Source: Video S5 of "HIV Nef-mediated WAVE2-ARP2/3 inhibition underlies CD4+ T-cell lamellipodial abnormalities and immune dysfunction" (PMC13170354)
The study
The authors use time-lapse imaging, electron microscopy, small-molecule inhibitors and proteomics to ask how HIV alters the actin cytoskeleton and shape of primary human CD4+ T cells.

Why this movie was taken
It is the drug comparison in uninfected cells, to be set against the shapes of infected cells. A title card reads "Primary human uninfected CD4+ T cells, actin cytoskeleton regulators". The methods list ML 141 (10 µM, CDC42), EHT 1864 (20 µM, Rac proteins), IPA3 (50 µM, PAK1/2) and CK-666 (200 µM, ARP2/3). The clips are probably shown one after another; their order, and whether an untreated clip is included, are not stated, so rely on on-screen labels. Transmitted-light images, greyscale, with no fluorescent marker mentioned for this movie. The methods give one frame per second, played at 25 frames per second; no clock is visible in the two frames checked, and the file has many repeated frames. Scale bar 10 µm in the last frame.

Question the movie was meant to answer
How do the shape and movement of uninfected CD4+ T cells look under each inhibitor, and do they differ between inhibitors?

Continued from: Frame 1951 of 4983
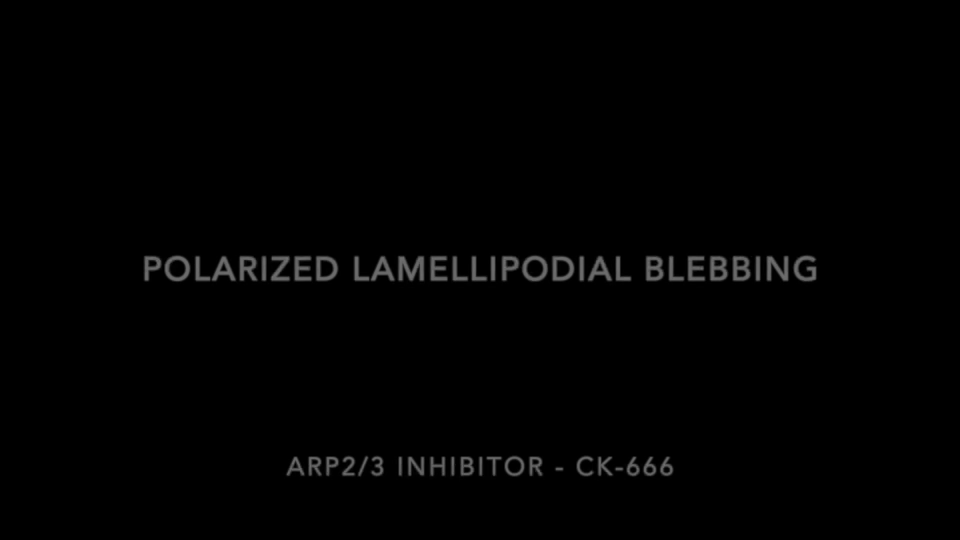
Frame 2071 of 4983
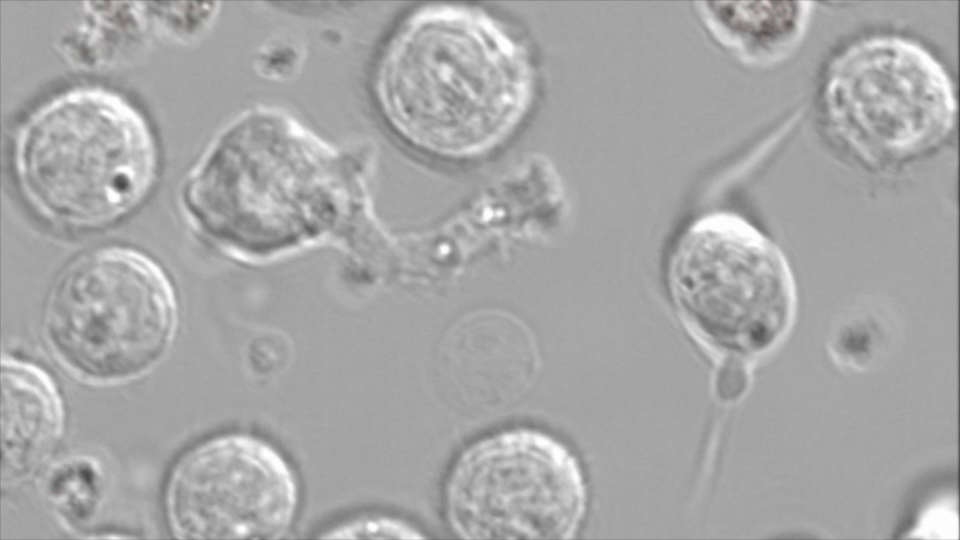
With ARP2/3 blocked, T cells can still be strongly polarised: this first live field, presumably CK-666 from the card just before it, holds two highly elongated cells among a round majority. One thick-bodied cell narrows into a ragged, granular arm, making it nearly three round-cell diameters long. The other is a smooth spindle with a thin process at each pole, one of which emerges through a small, smooth bulb and the other reaches toward a round neighbour.

Neither has an obvious broad, scalloped sheet, as expected if branched actin builds those, while formins and microtubules could support long, thin extensions. The arm may be a rear that fails to retract, since it bears fine fringes, but one frame cannot tell front from rear.

The bulb and the small nub beside the arm's base are bleb candidates; swelling and retraction must be seen to confirm it. A pale, empty-looking ring may be a lysed cell's ghost or a detached membrane vesicle, so some damage is possible.

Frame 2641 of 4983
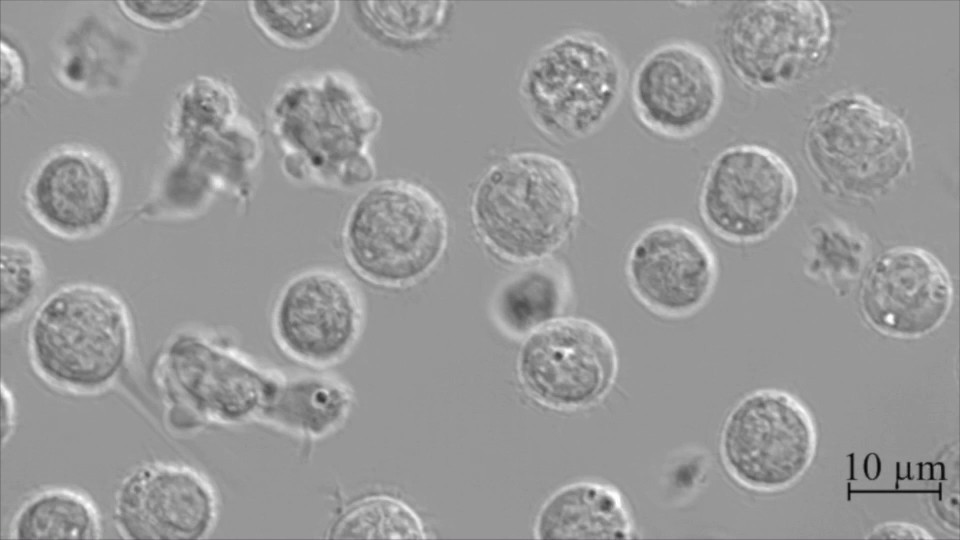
With ARP2/3 probably still blocked (no new drug card is visible), some polarised T cells bulge repeatedly at one end while the opposite end stays narrow, which supports the card. In the first field, the cell with the ragged arm swells a smooth lobe, about a third of a round cell wide, at the blunt end opposite the arm; it shrinks and smaller knobs rise on other corners. In the last field, a two-lobed cell keeps its waist and a small smooth lobe, while the other lobe shows a different set of rounded bulges from moment to moment. That fits pressure lifting membrane off a weakened cortex; partial ARP2/3 loss does the same at the front of other T cells (PMC7028084). These clips carry no running clock, so bleb speed cannot be given.

Polarity can also serve movement. One cell with smooth front bulges and a trailing knob travels about two round-cell diameters relative to its drifting neighbours, mostly body first, so limited crawling is likely. A pale ghost stays on the glass.

Other responses differ: one cell spreads ragged, angular margins, perhaps from incomplete block, and a late-entering cell bulges on several sides, which could mark dying. Several round cells bear fine hairs, which formins could build without ARP2/3.

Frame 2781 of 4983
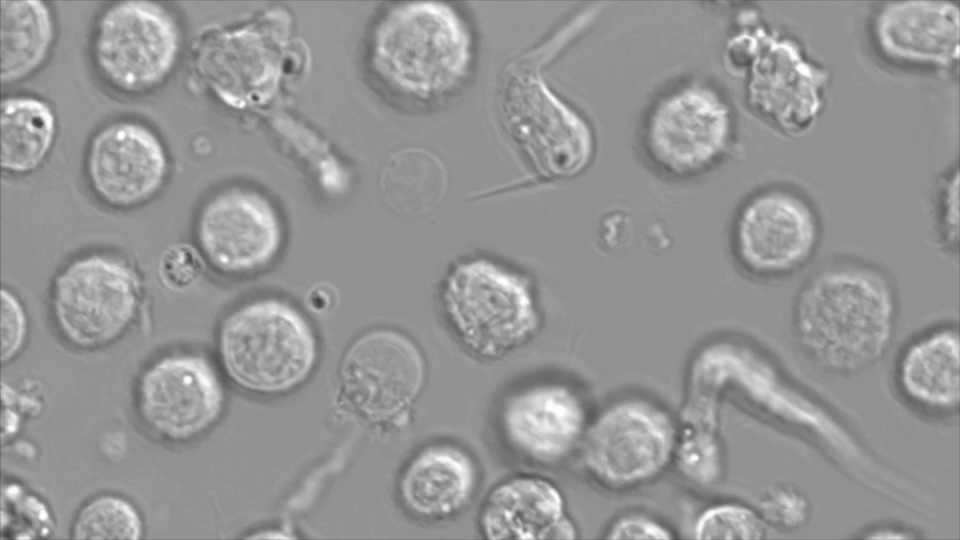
With ARP2/3 probably still blocked, the polarised T cells bend and reshape long tails as they drift, but I see no clear crawling. Round cells move about 40 µm together over the clip. The lobed cell with the downstream tail lags by several micrometres, yet so does a clumped cell that barely changes shape; the two-ended spindle lags by about 17 µm, with one process touching a round neighbour, so partial adhesion or tethering explains this as well as motility does. The spindle's upper process first points straight back, then folds into a V, as a flexible tail would, and finally the cell compacts with one process still out, presumably by myosin contraction. Another cell compacts and then draws out a long process. The lobed cell briefly carries a smooth lobe at the end away from its tail. Formin-built actin or microtubules could support such tails.

The current frame replays this field closer up, near its starting arrangement, so nothing has reversed. It shows rounded bulges on the lobed body and smooth bulbs on the clumped cell. Blebbing is plausible, but the empty ring and pale, swollen cell mean damage could also produce bulges. Broad scalloped sheets are not evident here.

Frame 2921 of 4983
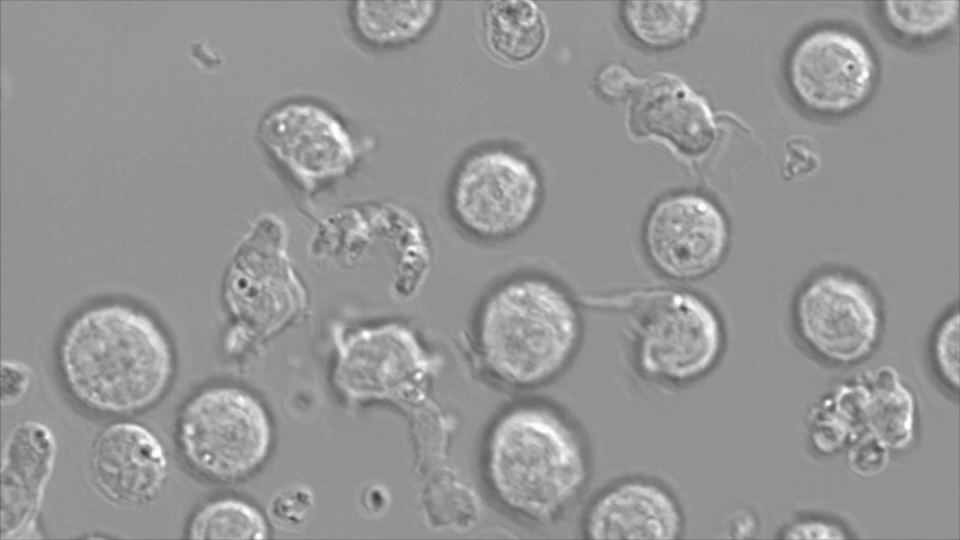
With ARP2/3 probably still blocked, the closer replay shows that the two-ended spindle can take up at least part of its length. It straightens and flattens, folds its two processes into a V, then becomes a compact, thicker body with one thin process still reaching a round neighbour. The other is no longer visible, presumably retracted by myosin, though it could be out of focus. The spindle lags the drift by about two round-cell diameters, and the process touching a neighbour may be tethered there, so crawling is still not shown.

The lobed cell gives better evidence for blebbing: a smooth, rounded lobe appears on its body and is soon replaced by smaller knobs and corners, while its tail persists. Change confined to the end opposite the tail fits the card's polarised blebbing. Another cell carries a stalked smooth bulb at one end and fine threads at the other. The granular crescent and unchanged clumped cell are probably damaged, so their bulges count for little.

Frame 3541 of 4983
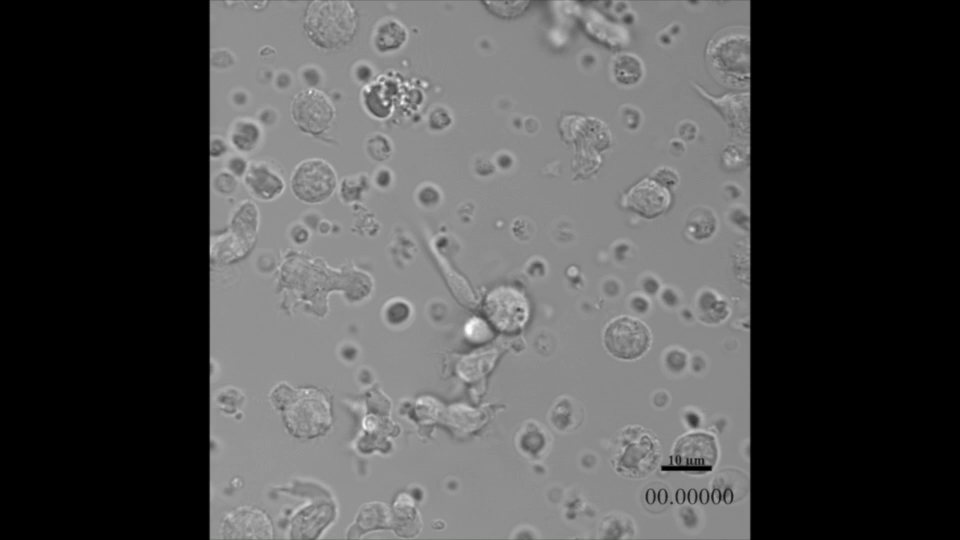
ARP2/3-blocked T cells can take a second form, which the authors' card calls the "rhino" phenotype: one long, tapering horn drawn from the cell body. One horned cell stretches about 30 µm, its straight point extending well past its bulk, while its neighbours stay round. Another field shows that the horn outlasts changes in the body: a lumpy, elongated cell about 23 µm long gathers its bulk into a round body within about a minute by its clock, while a tapering tail about 15 µm long persists, bends at its base and is still there after three minutes. Myosin could be pulling the contents to one end. Other work shows that losing ARP2/3 frees actin monomers for formins, so bundled filaments, perhaps with microtubules, probably support the horn. A uropod that fails to retract could look similar.

A further field holds two tapering cells meeting at blunt ends, their angle closing over about 80 seconds.

The latest fields carry no new drug label and their clocks stay at zero; if still CK-666, one is unusually rich in polarised cells. In the current one a slender cell, about 30 µm long when its tip is in focus, tapers away from a round neighbour, but a ragged, bulb-ended cell has broad, uneven margins, weakening my earlier claim that sheets are absent. Many small round bodies and granular cells suggest damage too.

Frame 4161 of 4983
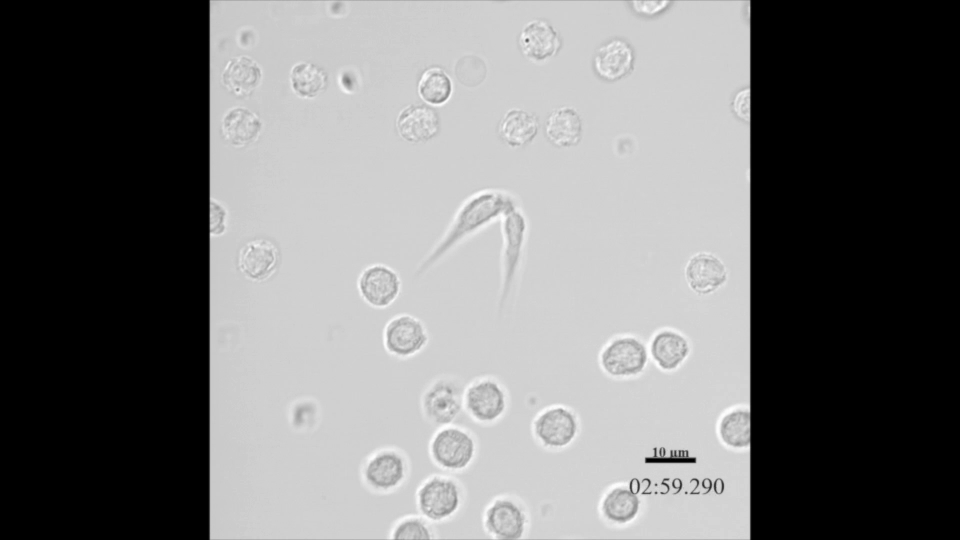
With ARP2/3 probably still blocked (I see no new drug card), horned T cells keep their long points yet bend sharply. In the last field, a two-horned shape starts bent, straightens within the first minute by its clock to a roughly 36 µm spindle, then folds over about two minutes into a narrow V. Its hinge moves some 12 µm relative to round neighbours, which drift only about 4 µm together, so passive transport cannot explain the change. Myosin pulling on a flexible cell, perhaps with uneven adhesion, could. The smooth, tapering arms outlast the fold, fitting support by formin-built filaments or microtubules.

Each arm has its own granular swelling, and they meet at a narrow joint. An earlier field shows the same arrangement more clearly: over two and a half minutes a kinked pair of tapering bodies hinges at a thin joint, and each body comes to show its own dense oval, probably a nucleus. Two horned cells attached at their blunt ends is therefore the likelier reading there, perhaps daughters not fully separated. But the thicker bulk changes arms in both fields, so rolling cells or contents shared through the joint remain possible.

Before these, other fields, all with the clock at zero, mix thin horns with many ragged, broad-edged cells. If CK-666-treated, they imply incomplete block or varied responses.

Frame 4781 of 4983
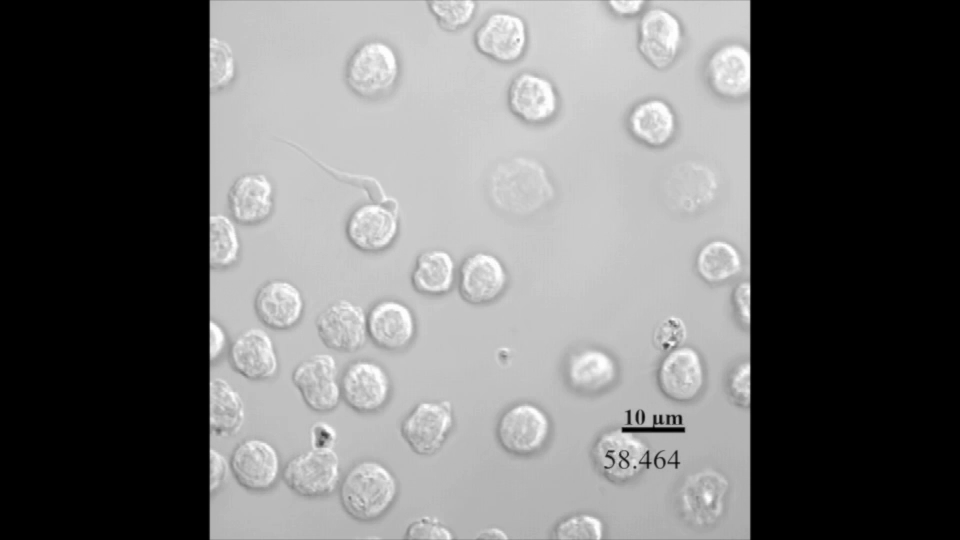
T cells with ARP2/3 probably still blocked (no new drug card) can reshape horn and body separately. First, the narrow V reopens: within about a minute and a quarter by its clock it becomes a nearly continuous spindle with one bent tip, so the fold was reversible.

In the next field, a ragged spindle about 34 µm long grows a smooth round knob at its blunt end. The knob swells in place from about 3 to nearly 7 µm, almost as wide as a round cell, while the middle thins and the whole shortens to about 28 µm; the tail then bends into a hook. A bleb at the blunt end, filled as myosin squeezed contents into it while the tail held, explains this best. The clock stays at zero while the early knob forms and reads 56 seconds when the body is round, so the full change took longer.

Separate fields hold other long, single-pointed cells. One is smooth and about 25 µm long with a rounded blunt end, showing that a horn does not require two attached cells. A round cell briefly tapers toward a fine thread and rounds again, perhaps pulled by a tether. The current cell's curved horn, about 20 µm long, joins a round body through a stout base and small bulb. Most neighbours are round, but pale, granular cells suggest some damage, and growth of a full horn remains unseen.

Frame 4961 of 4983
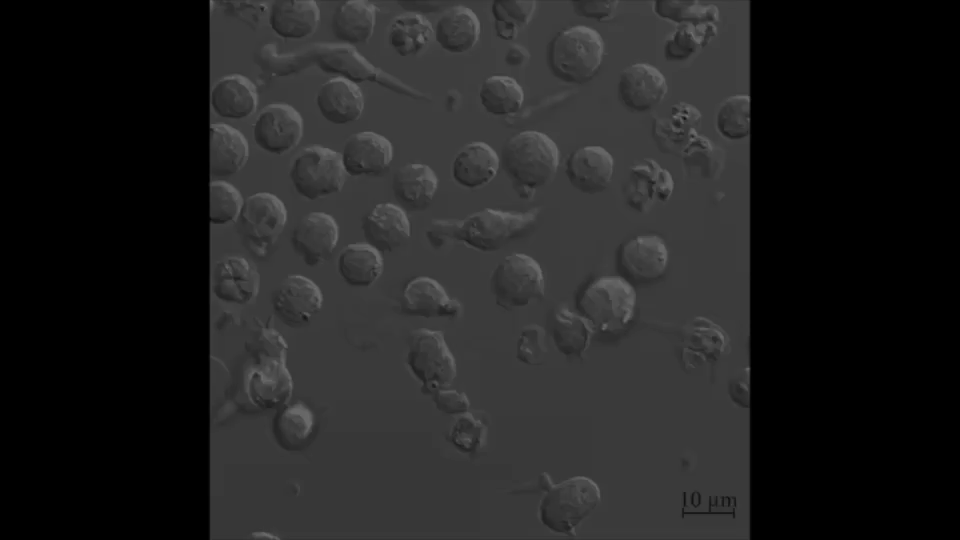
With ARP2/3 probably still blocked (no new drug card), T cells keep long horns and can rebuild the body around them. The horn with the round body straightens and swings within about 47 seconds by its clock. Horn and body drift some 8 µm together past ghosts that stay fixed, and now join directly, which favours one cell or a firmly bound pair.

In a later field, a roughly 40 µm double-swelled spindle shortens step by step to about 30 and then 25 µm: its upper process shrinks to a stub, the bulb at its waist ends up at the blunt tip, and one thick club remains with a thin tail. No partner detaches, so this was most likely one cell contracting, probably by myosin. In the last field, a lobed cell rounds up with a knob and fine thread behind it, moving about 10 µm farther than its drifting neighbours: limited crawling is plausible. Another cell's lobe draws out into a beaded neck.

Overall, horns are most conspicuous after the CK-666 card, suggesting that branched actin normally restrains elongation. But round cells are common in most fields, ragged margins persist, damage is common and no untreated clip was identified.

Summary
In T cells, CDC42 and Rac switch on ARP2/3, whose branched filaments push out sheets and ruffles; they also activate PAK1/2, which tunes filament turnover and contractility. Myosin squeezes the rear.

With CDC42 inhibited (frames 181 to about 700), round cells mostly drifted while elongated cells remodelled; some crawled across or against the drift, and one rounded up and slipped away. With Rac inhibited (about 731–1130), nearly all cells were round, yet a few kept ragged fronts and trailing knobs, and one moved against the drift. With PAK1/2 inhibited (about 1201–1570), cells kept scalloped sheets, but convincing crawling was rare.

After the CK-666 card (1701), a still micrograph and a diagram came first. Live fields from 2071 probably show ARP2/3-blocked cells, with repeated rounded bulges at one end and, after the "rhino" card, long horns. Tapered processes outlasted changes in the body: one shape folded into a V over about two minutes and reopened within the next minute or so, and one spindle's blunt end swelled into a round body while its tail stayed extended. Most cells in most fields stayed round.

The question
The movie answers this partly. All four treatments left many round, drifting cells with a polarised minority. CDC42- and Rac-inhibited cells could still form ragged fronts and crawl (frames 431–731 and 901–1201), while PAK-inhibited cells kept frilly sheets but travelled little (1201–1701). Fields after the CK-666 card differed most: one-ended blebbing (2071–2134, 2485–2641, 2872) and horned cells about 20–30 µm long. One cell there, with smooth front bulges and a knob behind, outpaced its neighbours by about two cell diameters (2269–2476). Growth of a full horn was never seen.

Ragged margins also persisted there. This movie has no identified untreated clip; in several fields of the companion movie of untreated uninfected cells on fibronectin, most intact cells are polarised with ruffled fronts and knobbed rears, so the excess of round cells here may be a drug effect, but coating and preparation may differ. With drift, differing densities, damaged cells and many unlabelled fields, I cannot rank the drugs' effects.

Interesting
1. Blebs and horns may be two states of one polarised cell: a smooth knob at a horned cell's blunt end grew into its round body while the tail held (frames 4285–4366). In other T cells, lowering ARP3 causes rounding and blebs at the leading edge (PMC7028084), and the authors' companion blebbing movie labels a transition between blebbing and rhino. I am confident of the swelling, not of its cause. Blocking myosin in CK-666-treated cells, with live actin and tubulin labels, should stop the swelling if pressure drives it. Formin knockdown or nocodazole would test the tail's support; SMIFH2 alone would not, because it also inhibits myosins (PMC8121067).

2. Some two-horned shapes are probably two cells joined at their blunt ends (3844–3925; perhaps 4024–4213), whereas another double-swelled spindle shortened smoothly into a single club (4870–4924). Joined pairs would overestimate horn length, and could mean that ARP2/3 loss alters cell–cell adhesion or separation after division. I am unsure. Nuclear and membrane dyes, with differently labelled cells mixed before treatment, would show whether one cell, two sisters or two unrelated cells are present.

3. Polarity and adhesion may be lost together: one polarised cell, probably CDC42-inhibited, rounded up and then slipped with its neighbours (551). Round cells may therefore be detached rather than incapable of polarising. My confidence is moderate, from one cell. Interference reflection imaging on ICAM-1 under controlled flow, with and without each drug, would test it.

